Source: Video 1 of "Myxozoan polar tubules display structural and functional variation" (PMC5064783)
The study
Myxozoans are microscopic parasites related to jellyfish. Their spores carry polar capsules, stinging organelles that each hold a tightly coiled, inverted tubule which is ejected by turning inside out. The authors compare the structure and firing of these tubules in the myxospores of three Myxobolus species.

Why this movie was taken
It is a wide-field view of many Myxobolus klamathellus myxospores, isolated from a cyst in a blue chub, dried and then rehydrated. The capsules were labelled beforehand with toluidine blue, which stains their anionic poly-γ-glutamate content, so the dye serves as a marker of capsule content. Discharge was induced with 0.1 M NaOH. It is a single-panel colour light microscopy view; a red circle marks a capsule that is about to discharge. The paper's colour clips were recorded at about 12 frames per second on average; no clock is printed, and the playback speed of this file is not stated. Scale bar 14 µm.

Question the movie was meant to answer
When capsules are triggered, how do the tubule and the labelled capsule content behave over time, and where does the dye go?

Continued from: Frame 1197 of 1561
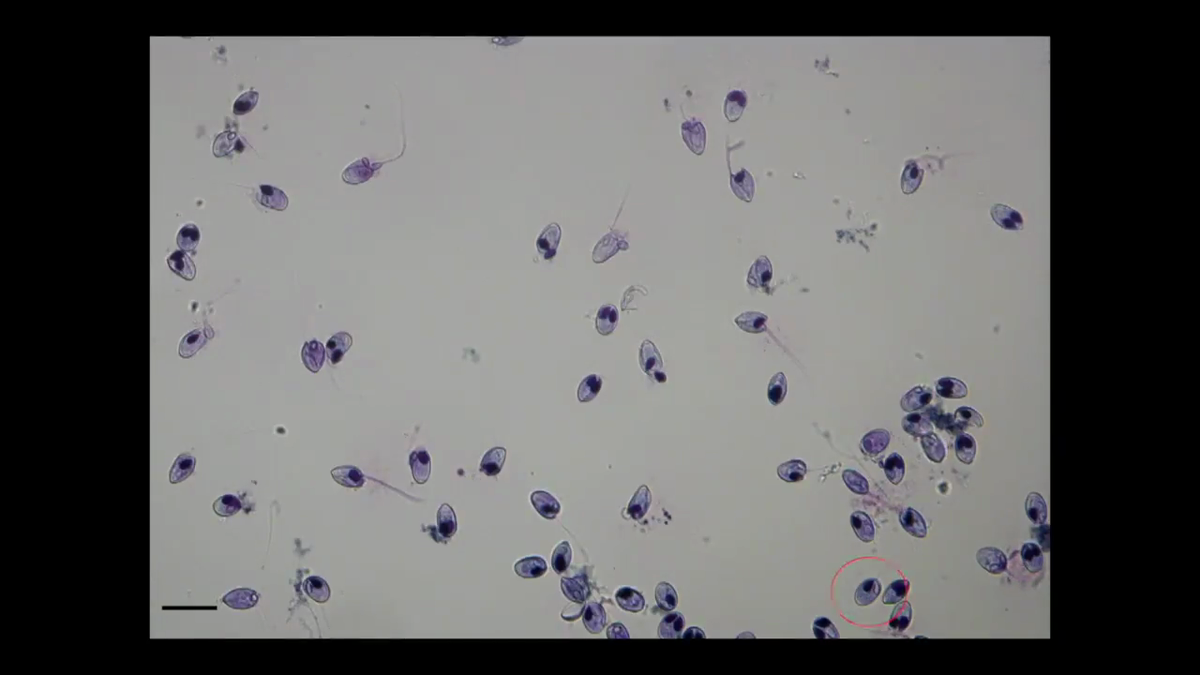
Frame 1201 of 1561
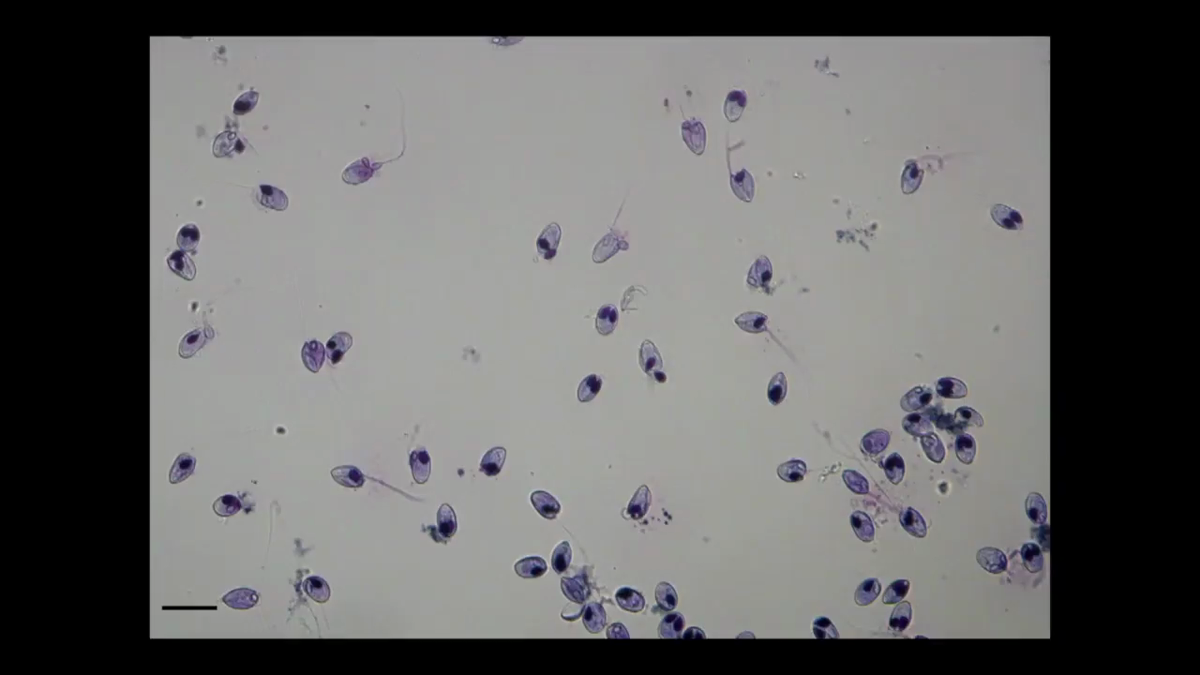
The system barely changes in these four frames, and no capsule fires: the spores that were still loaded, including the pair just circled, keep their dense masses and have no tubule outside. In the right-hand group, the slender stained shaft and a long fine thread running past the spores stand out more clearly from the haze. The contracted tubules near the left and centre remain in place, and the dense clumps in the upper right cluster persist, probably as aggregates or gel.

Faint stain looks slightly different across the whole field at once. The timing matches a periodic refresh of the compressed image rather than a burst of washing-out or a cut, so it says nothing about how fast polyanion disperses. What does carry over is that stained shafts and clumps survive while the clouds around them thin slowly, as expected if one fraction of the polyanion is soluble and another is retained. The quiet stretch also continues: loaded capsules show no partial discharge before they fire.

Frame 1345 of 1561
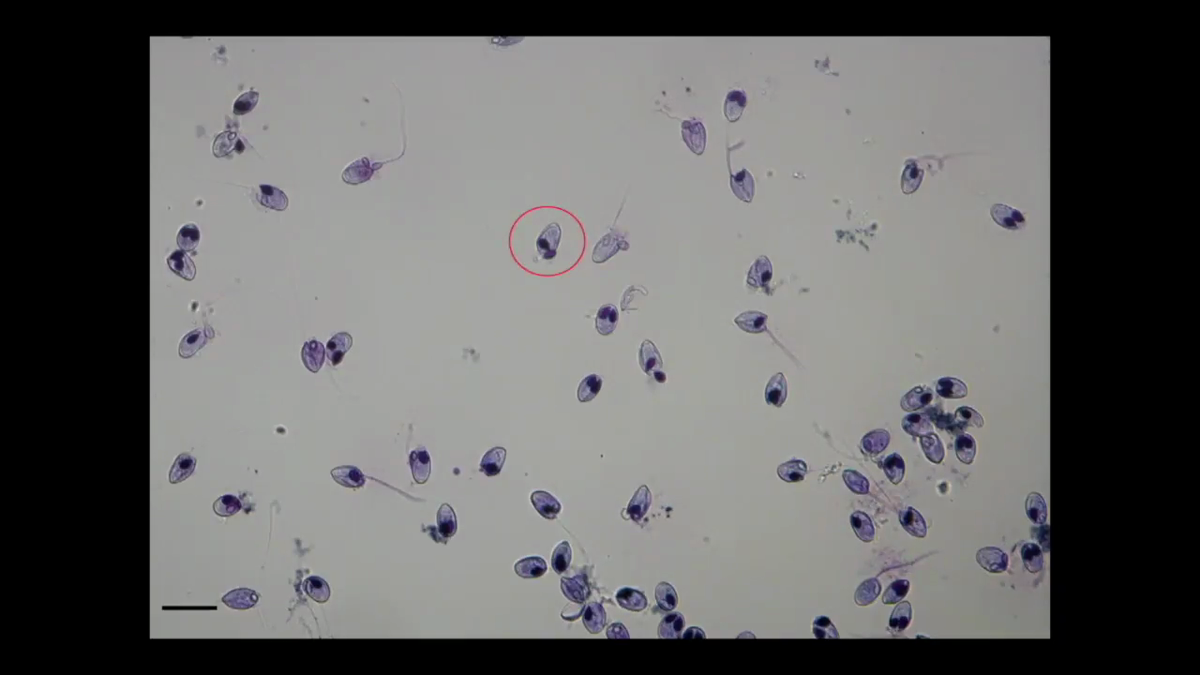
The spore marked in my last note fires a capsule, driving polyanion along a tubule that then shortens. The eversion is caught part-way: within 3 frames the tubule is over two scale bars long, and within about 6 more it reaches a little over three (44 µm), stained along its length with no cloud. It holds that length for roughly 10 frames. Dense clumps then appear along the near shaft just before the tip draws back, so leakage starts there before much shortening. Within another 24 frames the tubule is about half as long, with a granular dye cloud around its near part. The spore body loses its dark mass but barely moves, so the tip was probably not anchored; its neighbour stays loaded.

Over the next 100 frames the cloud pales while the short tubule stays stained and shifts from wavy to straighter, pointing more away from the spores. It therefore seems to remain flexible after contraction, probably moved by residual relaxation or fluid currents. The persistent stain again suggests that some polyanion stays in or on the tubule.

The newly circled central spore keeps two dense lobes and shows no long tubule.

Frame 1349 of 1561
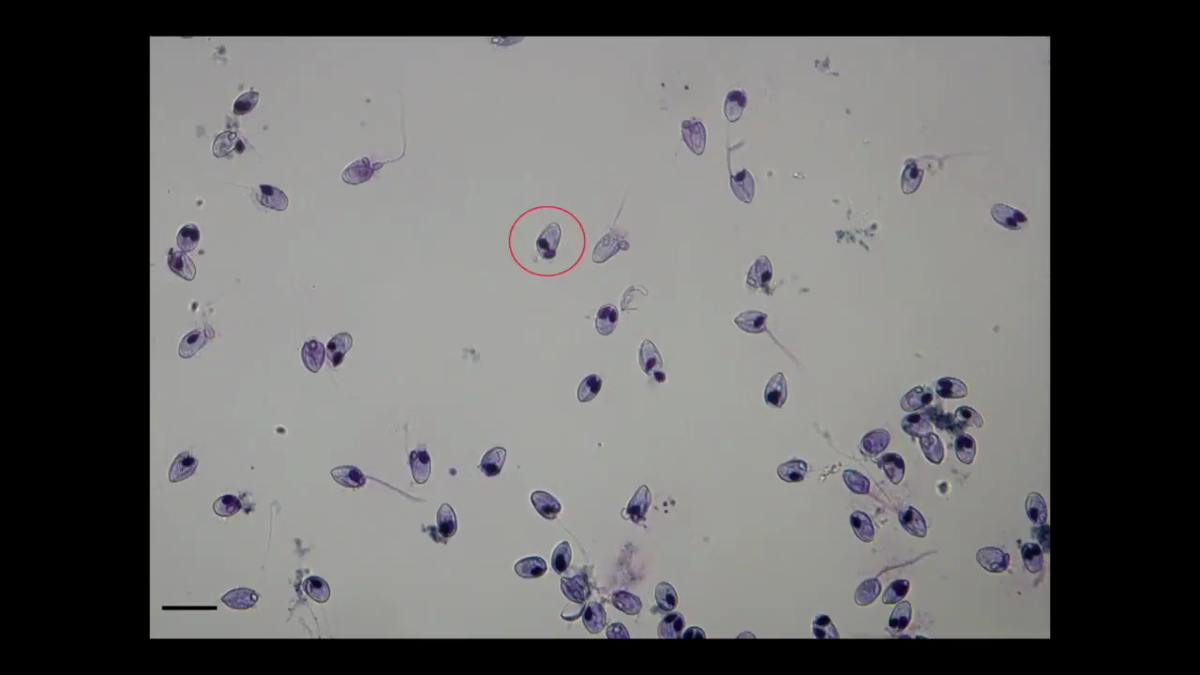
Several capsules have emptied, but probably during another cut: spores far apart change within two frames while older dye clouds jump to paler, so order and speed cannot be read. In the lower central cluster, one spore's dense apical mass has largely gone and a diffuse, granular plume of polyanion lies beyond its apex. The lower spore of the left-hand pair has also paled, keeping a smaller dark mass that is probably its second capsule. Neither shows a clear long tubule, so eversion and contraction may have fallen in the gap, or the contents may have leaked without eversion.

The spore that fired in my last note keeps its stained tubule at nearly the same length although most of the surrounding cloud has cleared. This again separates a soluble, dispersing fraction of polyanion from one retained in or on the tubule. The circled spore keeps both dense lobes and shows no long tubule.

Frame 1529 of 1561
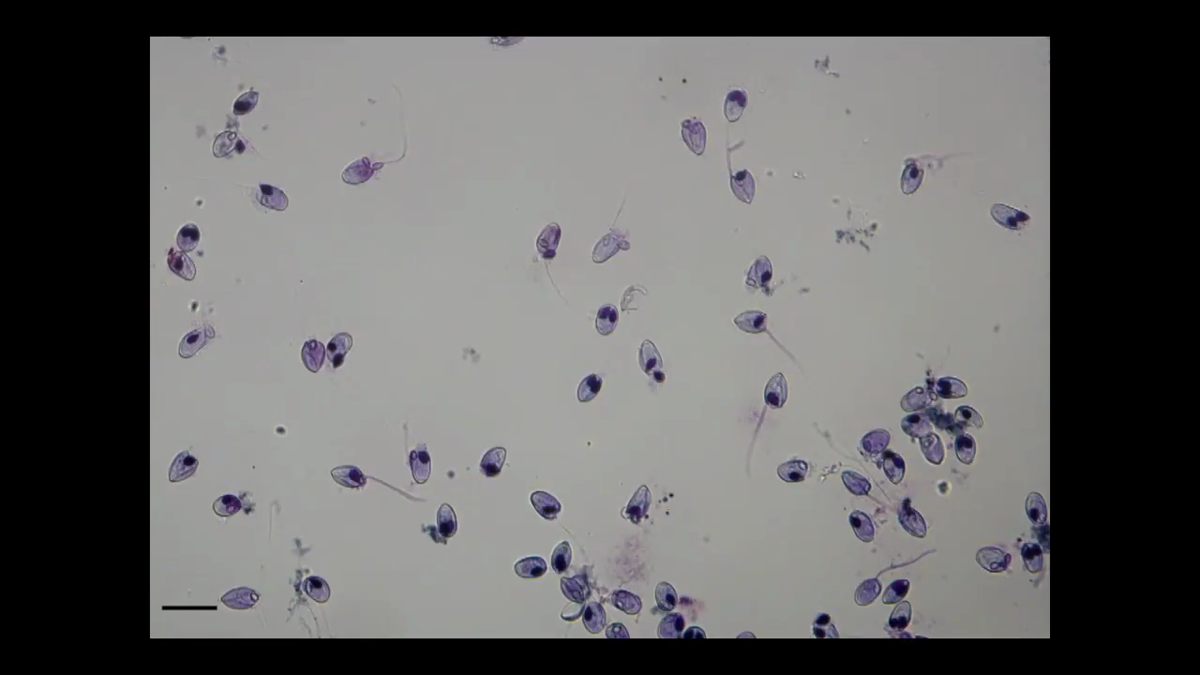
The circled spore fires one capsule. Within 3 frames a thick tubule over three scale bars (46 µm) long curves from its apex, with no dye cloud. Three to six frames later it starts to collapse, and within about 30 only a fine thread about a bar long remains, fitting recoil once pressure is lost. Only a faint halo and a few clumps appear outside, while the dense internal mass gives way to diffuse stain throughout the spore body as the tubule contracts, so some polyanion probably leaked inside the shell. The apical mass persists, probably the second capsule.

As that tubule contracts, a spore to its lower right fires. Within 3 frames its nearly straight tubule is about three and a half bars (47 µm) long; it holds for about 9 frames, then shortens to less than half with a granular plume beside its base. Over the next 120 frames the plume fades but the stained shaft persists, again separating dispersing from retained polyanion.

Near the end, three separated capsules release dense material within about 6 frames: dark clumps and fine threads in the upper-right cluster, a compact body in the lower central cluster that spreads, and a dark plug in the lower right cluster. Spores elsewhere do not jump, so this is near-simultaneous firing rather than a cut. The compact body and plug appear without a long tubule, so cohesive content can leave the spore this way.

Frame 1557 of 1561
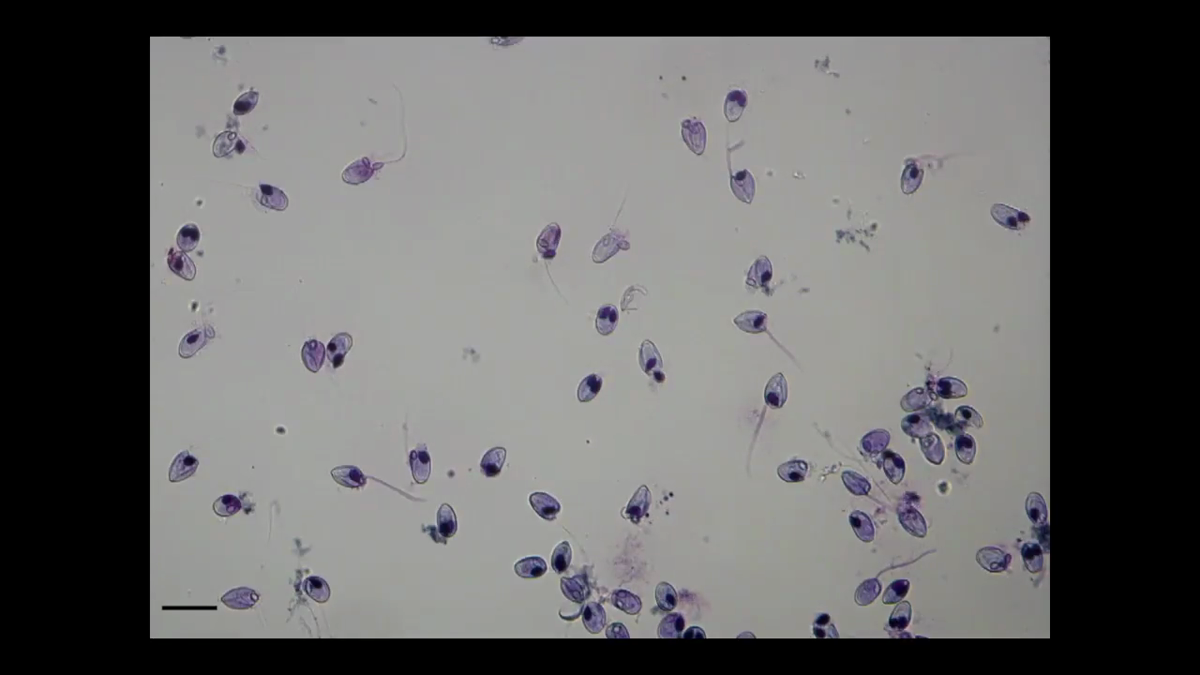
One capsule in the lower right cluster finishes losing its polyanion. At first a compact, dark plug bulges from the spore's apex. Within five frames it loosens into a ragged, paler clump with stain around it, then barely changes for the next 23. No new long tubule appears from this apex, so the content probably left as cohesive gel, through a ruptured capsule or around the tubule's base, although a brief eversion before this interval cannot be excluded. The fast step fits sudden loss of confinement, and the persistent clump fits a gel that disperses slowly.

Elsewhere nothing fires. Contracted tubules keep their length and stain, and the faint clouds hardly soften. Many spores still hold one or two dense masses despite the shared NaOH bath, so discharge remains incomplete at the end. Across the movie, polyanion therefore has several fates: retention in unfired capsules, passage into tubules with partial retention there, dispersal into the medium, or extrusion as clumps.

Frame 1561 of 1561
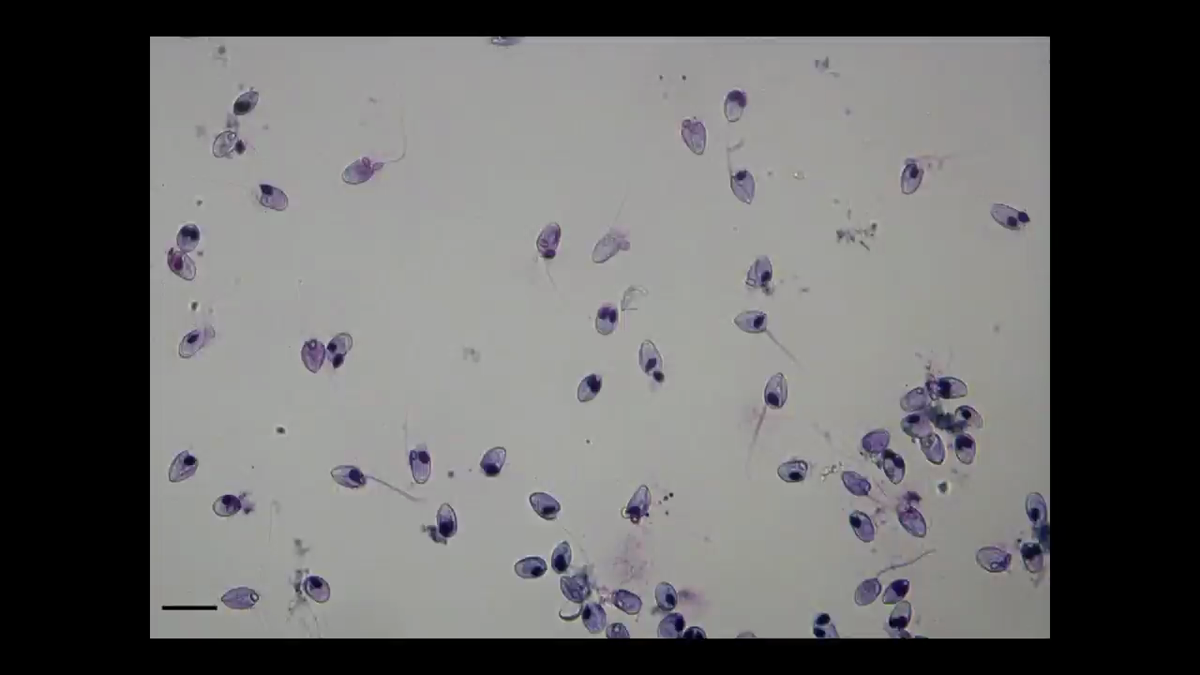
No capsule fires in these last four frames. The loaded spores keep their dense polyanion, the contracted tubules stay in place at the same length, and the clump outside the lower-right spore keeps its shape. The finest threads and faintest stain look weaker across the whole field at once, while spore outlines soften too. This is better explained by image quality than by tubules dissolving or dye leaving.

The system therefore ends in a mixed state. Fired capsules have probably spent their stored pressure, leaving short, still-stained tubules or extruded gel. Other capsules stay loaded, often beside an emptied partner in the same spore, so NaOH exposure alone did not discharge them all while we watched. Differences in plug strength, NaOH access or damage from drying could explain this, but the movie cannot separate them.

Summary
Each *Myxobolus* spore carries two capsules that act as stores of mechanical energy: release turns the coiled tubule inside out and drives stained poly-γ-glutamate into it. Times are frame numbers, because playback speed is unstated and two probable cuts (617–621, 1345–1349) hide some intervals. At frame 121 most capsules are loaded, though a few threads suggest earlier firing.

Eversion is fast: tubules reach most or all of their length within about 3–9 frames, some after a short stub has shown for several frames. This recurs near 172, 322, 358, 484, 655, 799, 955, 1081, 1210, 1378 and 1384. Measured tubules reach about three to five scale bars (42–71 µm), stay extended for roughly 5–20 frames, then lose about half their visible length or more, probably by elastic recoil as pressure falls. Dye clouds then fade while many short tubules stay stained. Other capsules release plumes or dark bodies with no long tubule seen. At frame 1561 many capsules remain loaded despite the shared NaOH bath.

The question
The movie answers this largely. The tubule extends, then contracts, and labelled content passes from the capsule into it and then outside. In nearly every event followed closely, the tubule is fully extended before any cloud appears; dye then escapes mostly along the near shaft, just before or as the tubule shortens (172–187, 322–343, 655–670, 799–832, 955–979, 1204–1240). Some dye disperses, some persists in or on the tubule (981–1161, 1345), and some leaves as clumps (617–621, 1519–1557) or probably leaks inside the spore (1384–1529). The exact openings through which dye leaves and the true firing speed are unresolved. Nor does the dye alone prove that intact polyglutamate has moved.

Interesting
1. The two capsules of one spore can discharge separately: one dark mass often outlasts its partner (301, 981, 1561). This could allow repeated attempts at attachment, or simply reflect uneven capsule damage. Independence is fairly certain, its function speculative. Fresh spores exposed to NaOH and to host mucus, with each capsule scored separately, would test this.

2. Contraction may reel in a spore whose tubule has stuck. The spore that fired near 322 slid about 16 µm toward its tubule while the far loop held its place, whereas spores whose tubules contracted near 670, 811, 973 and 1231 barely moved. This could bring spore and host together; in a related myxozoan, *Ceratonova shasta*, the tubule is thought to anchor the spore to the host (PMC5566210). Confidence is fairly high for the pull itself, since a close-up from the same study marks an anchorage point for this spore; its role in a host is untested. Adhesive and non-stick surfaces with tracked tips would test it.

3. Some capsules seem to lose compact content without normal eversion (1081, 1519–1557, and probably during the cut at 617–621), perhaps through rupture or a weak plug; near 487 one spore everted a tubule and extruded a dense mass together. Confidence is low to moderate because tubules could have been hidden or missed. High-speed imaging of fresh and dried spores, with minicollagen labelling to distinguish capsule wall from gel, would test this.

